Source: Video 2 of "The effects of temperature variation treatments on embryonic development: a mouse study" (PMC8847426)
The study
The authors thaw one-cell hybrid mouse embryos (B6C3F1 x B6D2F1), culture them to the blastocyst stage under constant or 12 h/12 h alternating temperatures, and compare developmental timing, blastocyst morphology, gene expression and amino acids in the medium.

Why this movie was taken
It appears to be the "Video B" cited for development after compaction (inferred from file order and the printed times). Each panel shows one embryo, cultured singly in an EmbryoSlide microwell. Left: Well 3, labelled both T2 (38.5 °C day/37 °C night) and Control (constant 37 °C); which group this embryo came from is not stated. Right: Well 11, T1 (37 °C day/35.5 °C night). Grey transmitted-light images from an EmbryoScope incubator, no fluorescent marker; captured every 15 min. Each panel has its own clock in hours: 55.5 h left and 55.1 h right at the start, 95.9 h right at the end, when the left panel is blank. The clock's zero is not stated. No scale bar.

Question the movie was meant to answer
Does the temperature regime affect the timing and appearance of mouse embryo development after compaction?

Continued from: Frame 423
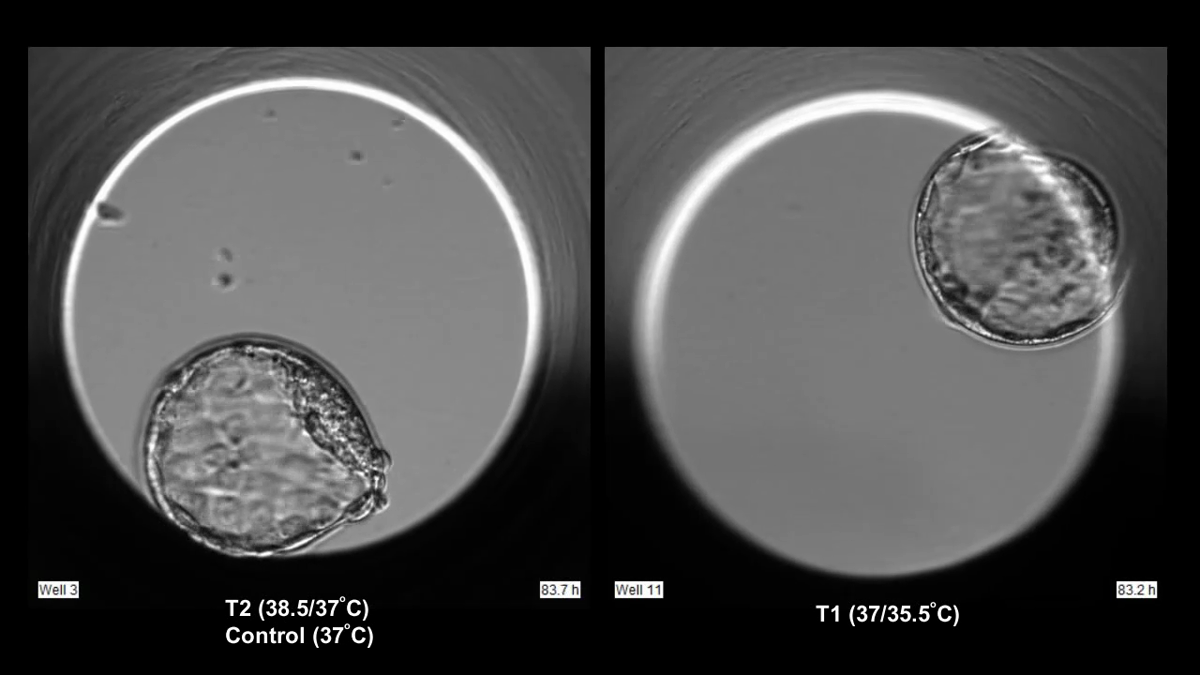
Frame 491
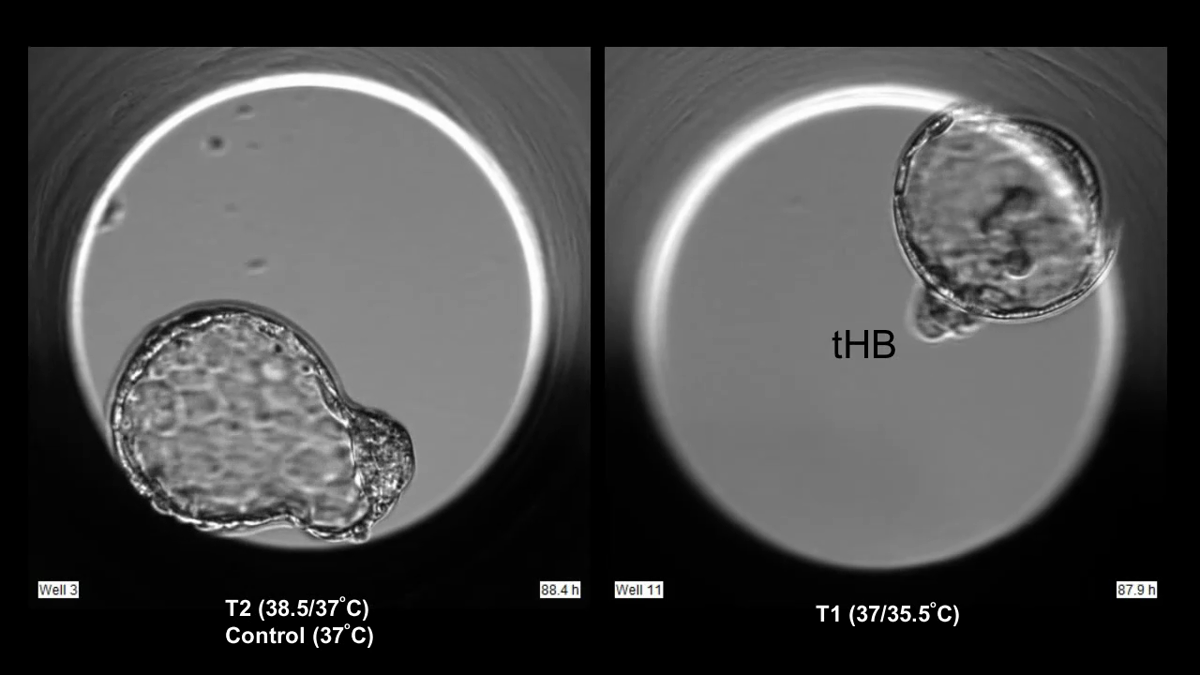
The Well 3 blastocyst resumes hatching and carries its presumed inner cell mass out first. From 84.4 to 86.1 h its blastocoel swells through the opening in the zona, and a waist forms where the shell's edges constrict it. The granular cluster moves past this waist and rounds from a crescent into a dome. Cavity pressure probably drives this, since trophectoderm is stretched into broad polygons at peak expansion. At 86.2 h the part still inside the zona shrinks in one step and its cells bulge, then refills; it loses volume again from 87.1 h and its wall thickens. The dome stays outside both times, unlike the first bud; the constriction may help hold it. The embryo is refilling by 88.4 h, so small leaks slow the exit without undoing it.

The T1 embryo begins hatching, marked tHB at 83.7 h, about 6 h after Well 3. Its bud becomes a few rounded cells by 84.8 h, probably trophectoderm squeezed through a narrow hole, and shrinks again. At 86.6 and 87.1 h it stretches into an elongated outpocketing, but is back to a small cluster by 87.3 h. Fluid may surge through the hole and drain back, though rolling could exaggerate this; the body stays expanded. Dark, curved material appears inside by 87.3 h, perhaps inner cells or a wall fold. The lag is shorter than at expansion, so this pair shows no steadily accumulating delay after cavitation.

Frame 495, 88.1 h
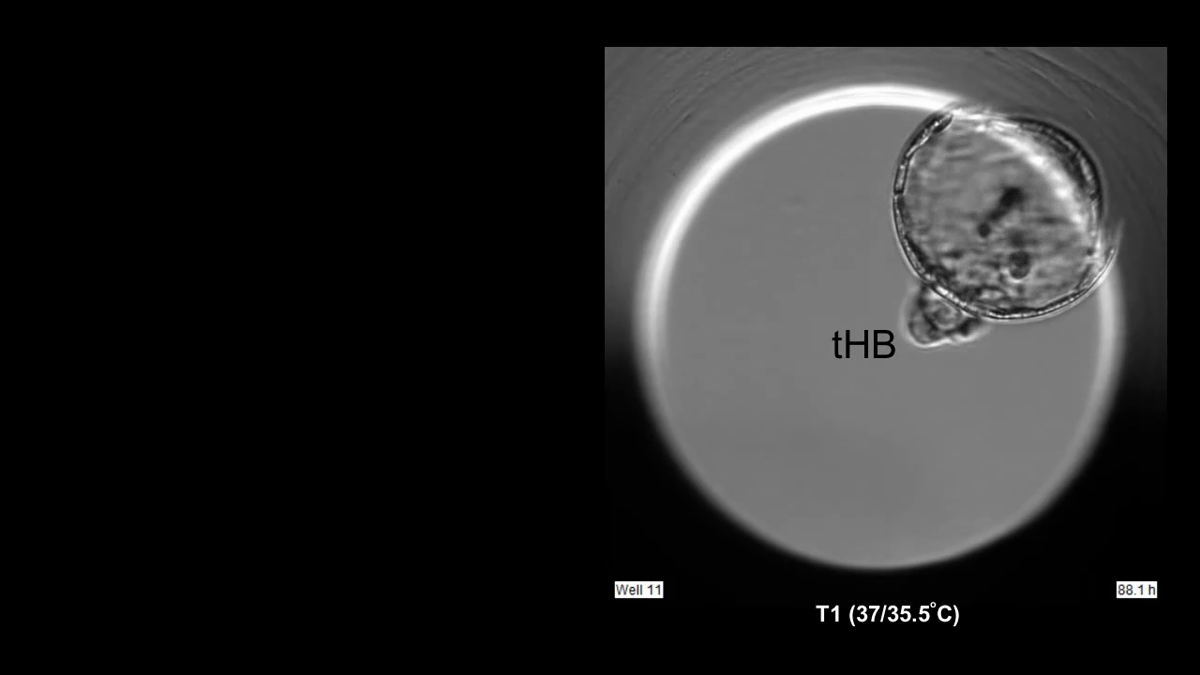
The T1 blastocyst holds its pressure and stays in early hatching. Over one 10-minute step its body keeps its size and remains pressed against the thin zona, so the hole holding the bud is not causing an obvious leak. The bud, still a few rounded cells, persists with clearer cell outlines and hardly any growth. The trophectoderm there probably plugs a narrow breach, letting the blastocoel stay inflated while cells squeeze out slowly. The dark, curved material inside now looks like separate patches. Inner cells or a wall fold may have shifted, but a small change in focus or orientation could do the same, so its identity remains open.

The Well 3 record ends here; the blank panel says nothing about that embryo's fate. It was last seen partly hatched and refilling, so this movie cannot compare when the two embryos complete hatching.

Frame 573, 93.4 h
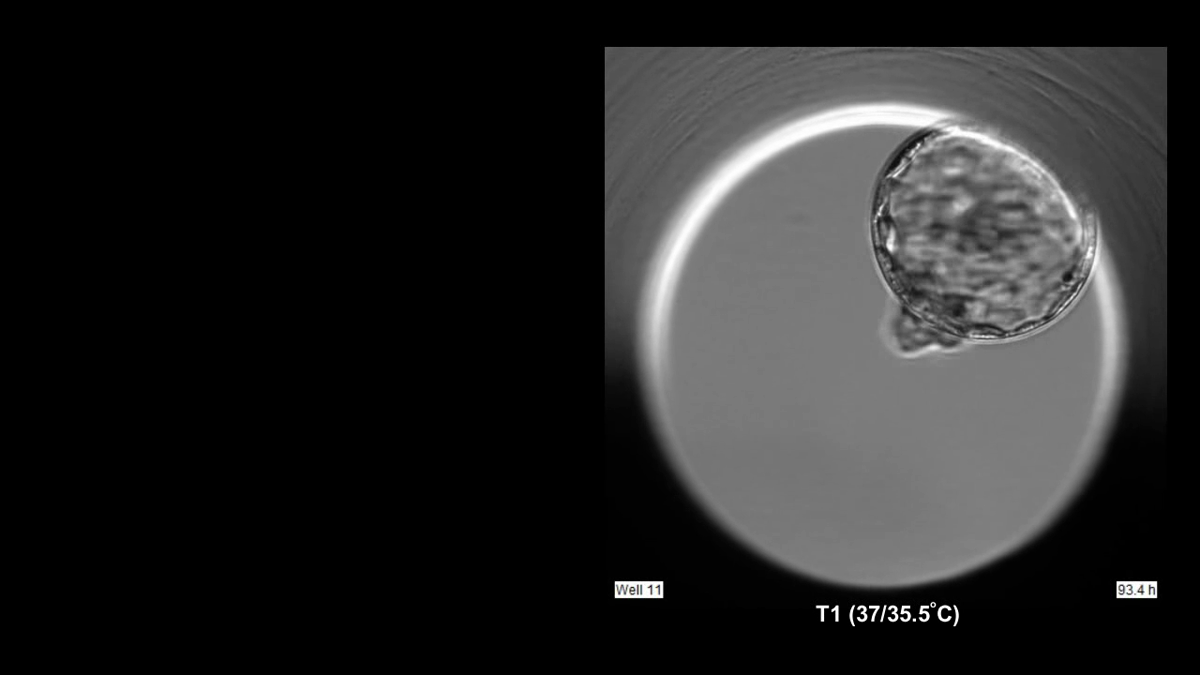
The T1 blastocyst stays inflated but stalls in early hatching: its bud grows and shrinks repeatedly without lasting gain. The bud nearly disappears at the zona's edge by 89.1 h, reappears as a larger cluster of rounded cells at 89.9 h, is large again at 91.3 h, small at 91.4 h, swells to several cells over 92.1-92.9 h and is small by 93.1-93.4 h. The trophectoderm may be pushing cells through the hole and drawing them back, but some of this is probably the embryo rolling, which hides the bud. The body varies by only several per cent and shows no collapse, so the bud probably still plugs the breach. A narrow hole may therefore be limiting exit more than weak pumping is.

The dark material, with a distinct round body until about 91.4 h, later becomes a band and then an even mottling. Inner cells or trophectoderm are probably turning through focus, so the inner cell mass remains unidentified. Nearly 10 h after tHB, T1 has not formed the broad waist Well 3 reached in roughly 8 h, though hole size could explain that as readily as temperature.

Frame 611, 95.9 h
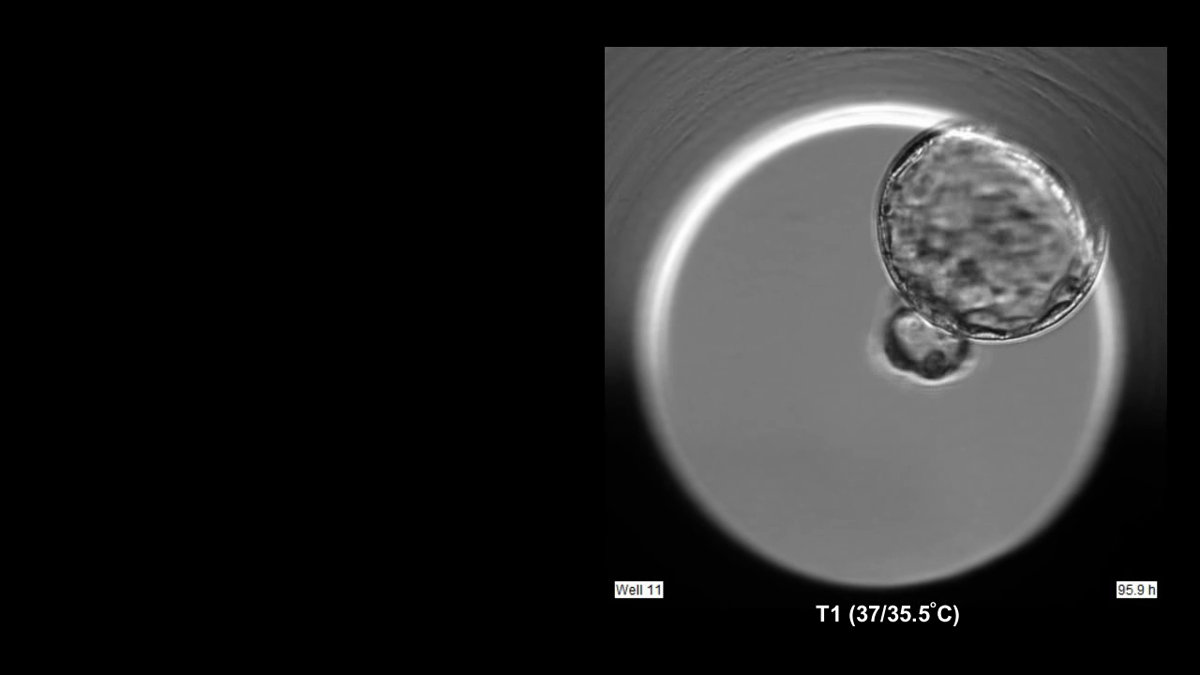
The T1 blastocyst is inflating its hatching bud into a small, fluid-filled outpocketing while its body stays expanded. At 93.8 h the bud is still a cluster of rounded cells. By 94.1-94.3 h, after the embryo has shifted, it is a clear, thin-walled blister about half the body's width, clearer than the brief outpocketing at 87.1 h. It looks small again from 94.4 to 95.1 h, then reappears with a pale centre and thick cellular rim, about two-fifths of the body's width by 95.9 h. Trophectoderm probably lines it, and blastocoel fluid may enter through a narrow neck, though a separately pumping cavity is possible. This weakens my earlier reading of a stall, but changes in orientation could account for much of the apparent shrinkage.

A granular patch inside the body at 94.1 h could be the inner cell mass, but it is soon lost to view. T1 remains unhatched 12 h after tHB. This pair shows T1 reaching the marked stages 6-11 h later, but cannot attribute that lag to temperature.

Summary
Each mouse embryo builds a pressurised epithelial shell. Trophectoderm cells probably seal together and pump ions inward, so water fills the blastocoel and presses on the zona. Both embryos began as morulae at about 55 h. Well 3 started cavitating at 55.9 h, where two fluid pockets appeared to merge, was a blastocyst at 58.5 h, expanded at 64.9 h and hatching at 78.1 h. It collapsed at 59.4, 70.4, 78.4 and 82.6 h, refilling each time; the collapses at 70.4 and 78.4 h each removed roughly half its volume within about 10 minutes. It pushed back through its zona opening, with its presumed inner cell mass outside by 86.1 h, and was still partly hatched when its record ended at about 88.4 h. T1 started cavitating at 62.9 h, loosened and lost its first cavity over about 66-67 h, and became a blastocyst at 69.2 h and expanded at 73.1 h. It collapsed at 76.6 h and deflated slightly at 78.9 h, showed a first small bud at 82.7 h and was marked hatching at 83.7 h. At 95.9 h its body remained inside the zona, with a small, fluid-filled outpocketing.

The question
The movie answers this partly. T1 reached every marked stage later, by about 7 h at tSB, 11 h at tB, 8 h at tEB and 6 h at tHB. The 70.2/69.7 h and 78.2/77.7 h frames show this. The paper's companion movie of the same two wells starts both clocks at 2.0 h, which supports a shared zero, and shows the lag growing from about 1 h at the two-cell stage to 4 h at four cells and nearly 6 h at eight cells. From tSB to tHB, T1 took about 21 h and Well 3 about 22 h. Most of the delay was therefore gained during cleavage, and this pair does not show slower later development. Both embryos formed expanded, hatching blastocysts; they differed in hatching shape (88.4/87.9 h). With one embryo per panel and Well 3's group unstated, temperature cannot be separated from individual variation, or T2 from Control.

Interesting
First, the zona hardly recoiled when Well 3 collapsed at 70.4 and 78.4 h. Pressure may therefore stretch it lastingly, so that each refill preserves earlier thinning. I am fairly confident of the weak recoil, less of its cause. Deflating blastocysts with a micropipette and measuring zona diameter and stiffness would test this.

Second, Well 3 hatched with its presumed inner cell mass leading. In another study, about 80% of figure-of-eight hatchings began near the inner cell mass, and in most of those it lay in the part outside (PMC5383253), so this route is not unusual. The breach may form near that pole, or flow may carry the cluster there. I am moderately sure of its identity. SOX2 and CDX2 staining, with live imaging of many embryos, would test this; opening the zona at chosen sites would separate the two causes.

Third, T1 kept its body inflated while its bud swelled into an outpocketing, briefly at 87.1 h and more clearly from 94.1 h, whereas Well 3 formed a broad waist. A narrow hole may restrict exit and divide the cavity, though rolling confuses the view, so confidence is low. Laser-made holes of different widths, with dye injected into the blastocoel, would test restriction and fluid continuity.

